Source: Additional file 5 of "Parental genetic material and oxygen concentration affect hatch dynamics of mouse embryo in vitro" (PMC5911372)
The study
The authors culture mouse preimplantation embryos (B6C3F1), either fertilized or parthenogenetic (oocytes activated chemically with SrCl2 and cytochalasin D, without sperm), and study how parental genetic material, oxygen concentration and the integrity of the zona pellucida (the glycoprotein shell around the embryo) bear on hatching.

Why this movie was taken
A sperm passes through the zona of a fertilized embryo but not of a parthenogenetic one, so the authors used a hypotonic test to compare the shells. Embryos cultured for 48 h were moved into a 20 µl drop of pure water under mineral oil and filmed immediately on a Zeiss inverted microscope. This movie shows parthenogenetic embryos with undrilled zonae; companion movies show fertilized embryos and parthenogenetic embryos with an artificial hole. Single greyscale transmitted-light view, no fluorescent marker; four round embryos in the first frame. The last frame is almost black, for a reason not stated. No clock or scale bar is printed; frame interval and scale are not given.

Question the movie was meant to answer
How do parthenogenetic embryos and their zonae respond to pure water, and does any cytoplasm pass out through the zona?

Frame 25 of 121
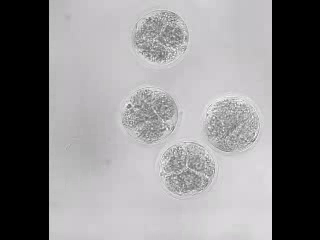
These are parthenogenetic mouse embryos at cleavage stage, each a cluster of blastomeres inside an intact zona pellucida. The zona is an elastic glycoprotein mesh that lets water and small solutes through, so the osmotic barrier is each blastomere's plasma membrane. In culture medium, the cells balance their solutes with the surroundings and normally leave a fluid-filled perivitelline space under the zona. In pure water, water should flow into the cells, swelling them until the zona confines them or their membranes rupture. Because no sperm has crossed these shells, the test asks whether an unpenetrated zona holds the cell contents in or has a weak point that lets cytoplasm out.

By this frame the blastomeres nearly fill their zonae and press flat against one another. The lowest embryo shows this best, with three cells meeting at straight borders, while borders are hard to make out in the right-hand one. This tight packing probably reflects swelling already under way, though without a frame from before the transfer, normal cell contact or early compaction could contribute. All four zonae remain round and continuous in this view, the cytoplasm is still granular and contained, and no material is seen streaming outside.

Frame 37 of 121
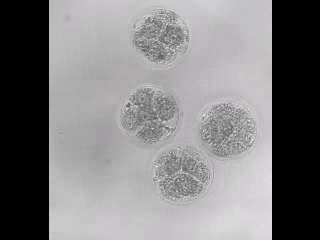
The zonae are widening while the blastomeres stay whole inside them. The shells gain about 2 to 3 per cent in diameter over this interval, yet the middle embryo's cell mass hardly grows, so clefts open there between the cells and the zona and persist, making individual cells easier to pick out. The cells look rounder and less evenly pressed together, and in the lowest embryo the border of the largest visible cell now bows toward its two neighbours, as it would if that cell held slightly higher pressure.

Swelling cells pushing outward should keep such clefts closed, so the tight packing seen earlier is weak evidence of swelling. Something other than direct cell pressure probably moves the shell: large molecules trapped beneath it may draw in water, or the glycoprotein gel itself may swell in pure water. The cells may also have pulled apart as their surface tension or adhesion changed. Two embryos drift and the focus shifts, so details of cell shape are less certain than the shell's growth. No membrane rupture can be established, and no cytoplasm is seen crossing any shell: the unpenetrated zonae still hold their contents.

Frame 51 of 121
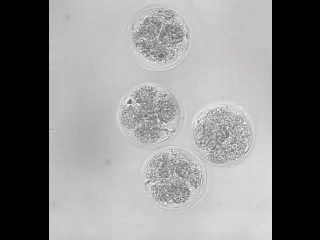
The blastomeres of the lowest embryo are probably starting to fail under the water load. Its three cells keep a sharp Y-shaped junction at first, but the junction then breaks up and fades, leaving a ragged gap above the lower cell and looser granular material around denser patches. That fits plasma membranes becoming leaky or rupturing: once solutes escape, a membrane no longer holds a smooth, tense border, while organelles and cytoskeleton can remain as a granular mass. The top embryo still shows a clear cell border, so a general focus change is a poorer explanation, although the lowest embryo drifts and may have tilted.

The zonae keep widening, by roughly another 2 to 3 per cent in diameter in the top, middle and lowest embryos, so the shells go on yielding whether or not the cells inside press on them. They stay round and unbroken, with no visible cytoplasm outside. If cells are lysing, the unpenetrated shell is retaining their visible contents; dissolved molecules could leave unseen.

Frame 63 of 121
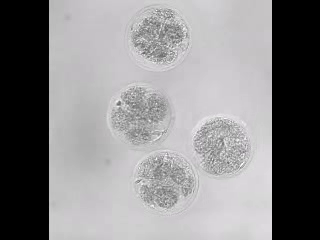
The blastomeres now behave more like leaky granular masses than like tense cells with smooth borders. In the lowest embryo, the gap above the lower cell persists without a smooth membrane reforming, and the granular cytoplasm stays in dense patches, with clear fluid between them and the zona. This supports my reading of membrane failure: with the osmotic barrier lost, organelles probably stay trapped in remaining cytoskeleton. The masses do not shrink, and the shells widen a little further, so the clear space comes from the zona moving outward rather than from cells collapsing. In the top embryo, the sharp border between two cells has become a broader, less regular line, so its membranes may be starting to fail too.

In the right-hand embryo a notch at the edge deepens and a central cleft appears, but it also shifts position and may have turned to expose existing cell borders. Blurring in the middle embryo may be focus.

All four zonae stay round and closed, with no granular plume outside, so these unpenetrated shells still retain the visible cytoplasm.

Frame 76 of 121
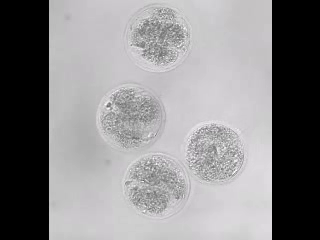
Membrane failure is probably beginning in the top embryo. The border between its two upper cells, already irregular, stays readable for most of the interval and then breaks into a fainter, interrupted line, while clefts open beside the lower cell and near the small upper lobe. The blastomeres look increasingly like granular masses joined in the middle, as expected if leaky membranes no longer keep them taut. This embryo barely moves, so rotation is unlikely, though focus could contribute.

In the lowest embryo, the dense patches even out and granules blur much of the gap above the lower cell, suggesting loosened cytoplasm is spreading within the shell. The middle embryo's cell outlines also fade. The right-hand embryo still fills its zona, and its edge notch disappears as it drifts, so that notch was probably a matter of orientation rather than damage.

The zonae of the top, middle and lowest embryos widen by another 2 per cent or so, more slowly than at first. They remain closed, with no granular cytoplasm visible outside, so cell breakdown without visible leakage remains the best reading.

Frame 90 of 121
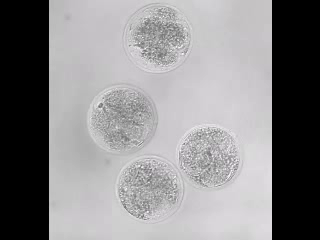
The granular cytoplasm is spreading to fill the shells, as expected if failed plasma membranes no longer keep the blastomeres separate and the diluted, loosened cytoskeleton lets organelles disperse. The middle embryo shows this best: its cell outlines keep fading and granules finally appear across the clear area beside the zona. That last step is abrupt, so tilt or focus may exaggerate it, but a dark body near the opposite edge stays in place, arguing against a large rotation. In the lowest embryo, the gap between cell masses closes early, then the contents become more even. That first step is also abrupt and a small edge body vanishes with it, so tilt or focus may contribute there too.

In the top embryo, the remnant of the border between the two upper cells fades almost completely, which strengthens the case for membrane failure, although the embryo keeps its lobes and clear spaces, so its cytoplasm probably remains more cohesive. The right-hand embryo's central cleft becomes less distinct as it drifts, but lysis there is uncertain.

All zonae stay round and closed, their widening now slowed to a per cent or two, and no granules appear outside: they still confine the visible contents.

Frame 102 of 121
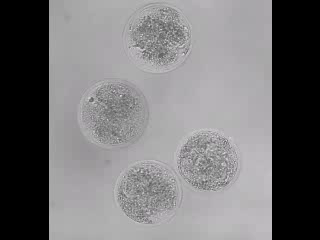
The blastomere remains keep mixing slowly inside the shells, with no new burst. In the middle embryo, the last coarse folds beside the zona disappear and fine granules occupy most of the space, while the dark body keeps its place relative to the shell even as the whole embryo drifts. This supports cytoplasm dispersing after membrane failure, probably by diffusion and slow flow of organelles no longer held in separate cells. The right-hand embryo loses its dark central spot and looks more uniform, but it moves too, so lysis there remains unproven.

Mixing is incomplete: the lowest embryo keeps a paler pocket at its edge, and the top embryo keeps its lower clefts, although its upper lobe blends a little more into the main mass. Residual cytoskeleton or cell adhesion may hold that material together.

The zonae neither widen measurably nor open, and no granular plume appears outside, so further pressure build-up seems unlikely. The late dimming affects the whole field and is not evidence of lysis.

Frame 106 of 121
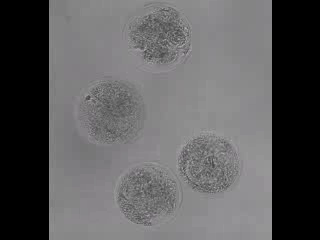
The contents have probably reached a near-steady state, with no new swelling, rupture or release. In the middle embryo, fine granules still fill most of the zona and the dark body keeps its position relative to the shell as the embryo drifts. The pale pocket in the lowest embryo and the lower clefts in the top one also remain, so some material is still held together, probably by residual cytoskeleton or adhesion.

In the right-hand embryo, a dark central cleft and a curved line near one edge come into view, abruptly at first and then hold. Lysed cells would not be expected to rebuild a border, so its earlier uniform look, which I linked to mixing, was probably focus or orientation. Some blastomere boundaries may persist there.

The zonae look fainter because the whole picture is fading evenly toward black, which does not indicate that they are dissolving. Their visible arcs keep the same size, and no cytoplasm is seen outside.

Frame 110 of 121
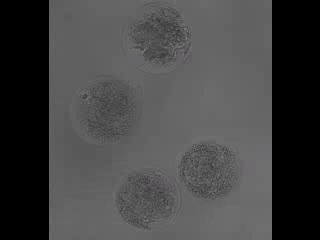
The embryos remain in the late, near-steady state, with no new swelling, bursting or release. The top embryo keeps its lobes and lower clefts, and the lowest keeps its edge pocket, though that pocket is less distinct. Residual cytoskeleton or adhesion probably still limits mixing in both.

The right-hand embryo changes most: its central cleft gives way abruptly to curved internal lines and a small pale area near the edge, then to an even, granular look. Since it shifts position and different structures come and go within a few frames, rolling or focus explains this better than fresh lysis. The curved lines allow for surviving cell boundaries but do not prove intact membranes.

The middle embryo keeps its dark body beside the zona. Its margin now looks smooth and pale, but fine granules near the shell are the first detail to be lost as the picture fades, so this is no sign that the cytoplasm has drawn back. The visible zona arcs keep their size, and no cytoplasm appears outside, although the fading picture would now hide a faint leak.

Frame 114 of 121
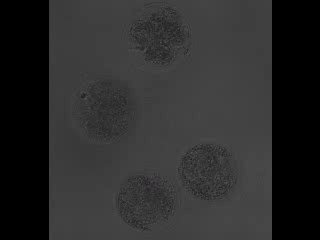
The embryos show no clear biological change over this interval: nothing visibly swells, ruptures or escapes, as expected once osmotic water entry has largely run its course. The top embryo keeps its lobes and lower clefts, so its cytoplasm remains cohesive, probably through residual cytoskeleton or adhesion. The middle embryo keeps its dark body at the same edge of the shell, but how far its granules reach toward the zona can no longer be judged.

The right-hand embryo still holds a compact, round granular mass. Its faint internal lines fade with the picture, so their loss cannot be read as cell boundaries breaking down, and whether this embryo has lysed remains open.

The zonae are now only partly visible, but the contents keep nearly the same extent and no granular plume lies outside. That fits shells that still confine the visible cytoplasm, though a small or dilute leak would be missed in so dark a picture.

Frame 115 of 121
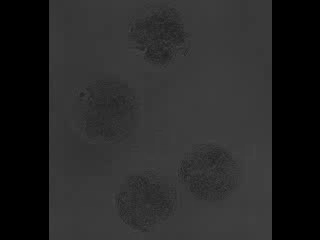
The embryos show no biological change that can be trusted across this single frame step, which fits contents that have already settled after osmotic water entry ran its course. The right-hand embryo looks suddenly patchier, with its fine granules smoothed into darker and paler areas. All four embryos lose fine texture together as the picture fades, so this is loss of image detail, not cytoplasm clumping or new membrane failure, and that embryo's lysis stays unresolved.

The coarser structures persist: the top embryo keeps its lower lobe and the clefts beside it, so its cytoplasm is still held together, and the middle embryo keeps its dark body near the shell. Each granular mass occupies about the same area, with no plume beyond it. The zonae themselves are now almost invisible, so continued confinement is inferred from the unchanged extent of the contents, and a faint leak could not be seen.

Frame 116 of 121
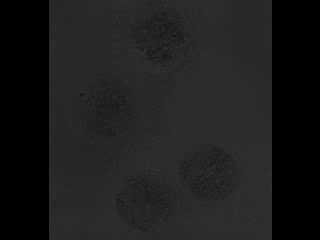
The embryos show no trustworthy biological change in this single step, consistent with contents that settled once the osmotic load had run its course. Smooth areas appear within the granular cytoplasm, in the right-hand embryo near its edge, in the lowest near its centre and in the top one beside its cleft. They arise together in separate embryos as the whole field darkens, and have straight-sided edges, so they reflect lost image detail rather than vacuoles, clearing cytoplasm or fresh lysis.

The top embryo keeps its lower lobe, so its cytoplasm still coheres, and the middle embryo keeps its dark body at the same edge. Each mass holds about the same extent, with no burst or outward plume. The zonae can no longer be followed, so the evidence that unpenetrated shells retain visible cytoplasm rests on the earlier, brighter frames; this one can exclude only a large release.

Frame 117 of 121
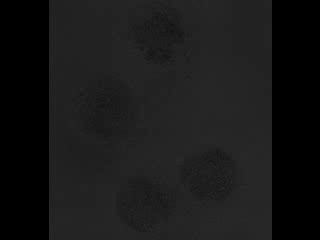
The embryos show no biological change that can be trusted in this step, which fits contents already settled after the osmotic load ran its course. In the right-hand embryo, the smooth area near its edge fills with texture again while other smooth patches appear elsewhere. Cytoplasm would not clear and re-form granules this way, so this supports the previous note's reading of lost image detail, and that embryo's lysis remains unresolved.

All four masses stay in place with roughly the same extent, without bursting or collapsing. The top embryo's lower lobe is still just recognisable, but its cleft and the middle embryo's dark body are now too faint to show whether its contents still cohere or stay put. A vague shadow beside the middle embryo was already there and has no granules or link to a breach, so it is probably uneven lighting rather than escaped cytoplasm. The zonae cannot be seen, so this frame adds nothing on fine leakage.

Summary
Pure water should enter the blastomeres through their plasma membranes, while the permeable, elastic zona confines whatever the cells release. At frame 25 the cells are tightly packed with straight shared borders. By frame 37 clefts separate cells from shells. In the lowest embryo, the Y-shaped junction breaks up between frames 42 and 51, probably because membranes have failed. The top embryo's border blurs from about frame 56, is broken at 76 and has almost gone by 90 to 95. Granules spread through the middle embryo and, less completely, the lowest (frames 76–102), while the top embryo's lobes stay together, probably through residual cytoskeleton or adhesion. Lysis in the right-hand embryo remains unproven.

All four zonae widen steadily and ever more slowly from frame 25 to about frame 90: by roughly 11 to 14 per cent in diameter in the top, middle and lowest embryos and about 6 per cent in the right-hand one, with some 60 to 70 per cent of that gain reached by frame 63. The shells therefore stretch or swell without visibly opening. After frame 102 the contents change little. The darkness at both ends is an even fade shared with the companion movies, so it is editing, not biology. Real time is unknown because the frame interval is not given.

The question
In pure water, the zonae enlarge but remain closed, while the cells of at least two embryos, probably three, lose their boundaries and their cytoplasm loosens inside the shell. Frames 25, 63 and 102 show this best. No granular cytoplasm is seen crossing any zona through frame 102. Frames 106–114 agree, with falling sensitivity, and from frame 116 only a large release could be excluded. Such a release would be visible earlier: in the companion movies of fertilized and of drilled parthenogenetic embryos, blebs and clouds of granules emerge from at least three of the four embryos. Retention here therefore fits a shell without an opening, and the drilled embryos suggest that a hole alone is enough for escape. A few embryos per drop cannot prove that the sperm's passage made the opening in fertilized ones, and dissolved molecules could escape unseen.

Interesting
1. The zonae enlarge while clear space opens beneath them (frames 25–63): the top shell gains about 8 per cent in diameter and its cell mass only about 2, so direct pushing by cells is not the whole explanation. Trapped macromolecules may draw water in, or the zona gel may swell at low ionic strength. The expansion is clear; the mechanism is a guess. Empty zonae in water, and embryos in dextran or isotonic low-salt sucrose, would help separate these.

2. The embryos break down differently: the middle one disperses, the top one keeps its lobes, and the right-hand one, whose shell widens least, stays packed with granules. Cell stage, adhesion or cytoskeleton could differ. The difference is clear, the cause is not. Membrane-impermeant dye, actin labelling and E-cadherin blocking could test it.

3. The middle embryo's dark body survives beside the zona (frames 25–114) while nearby cells lose their outlines. It may be a degenerate first polar body or a fragment. Its persistence is clear, its identity uncertain; DNA and membrane stains could identify it.

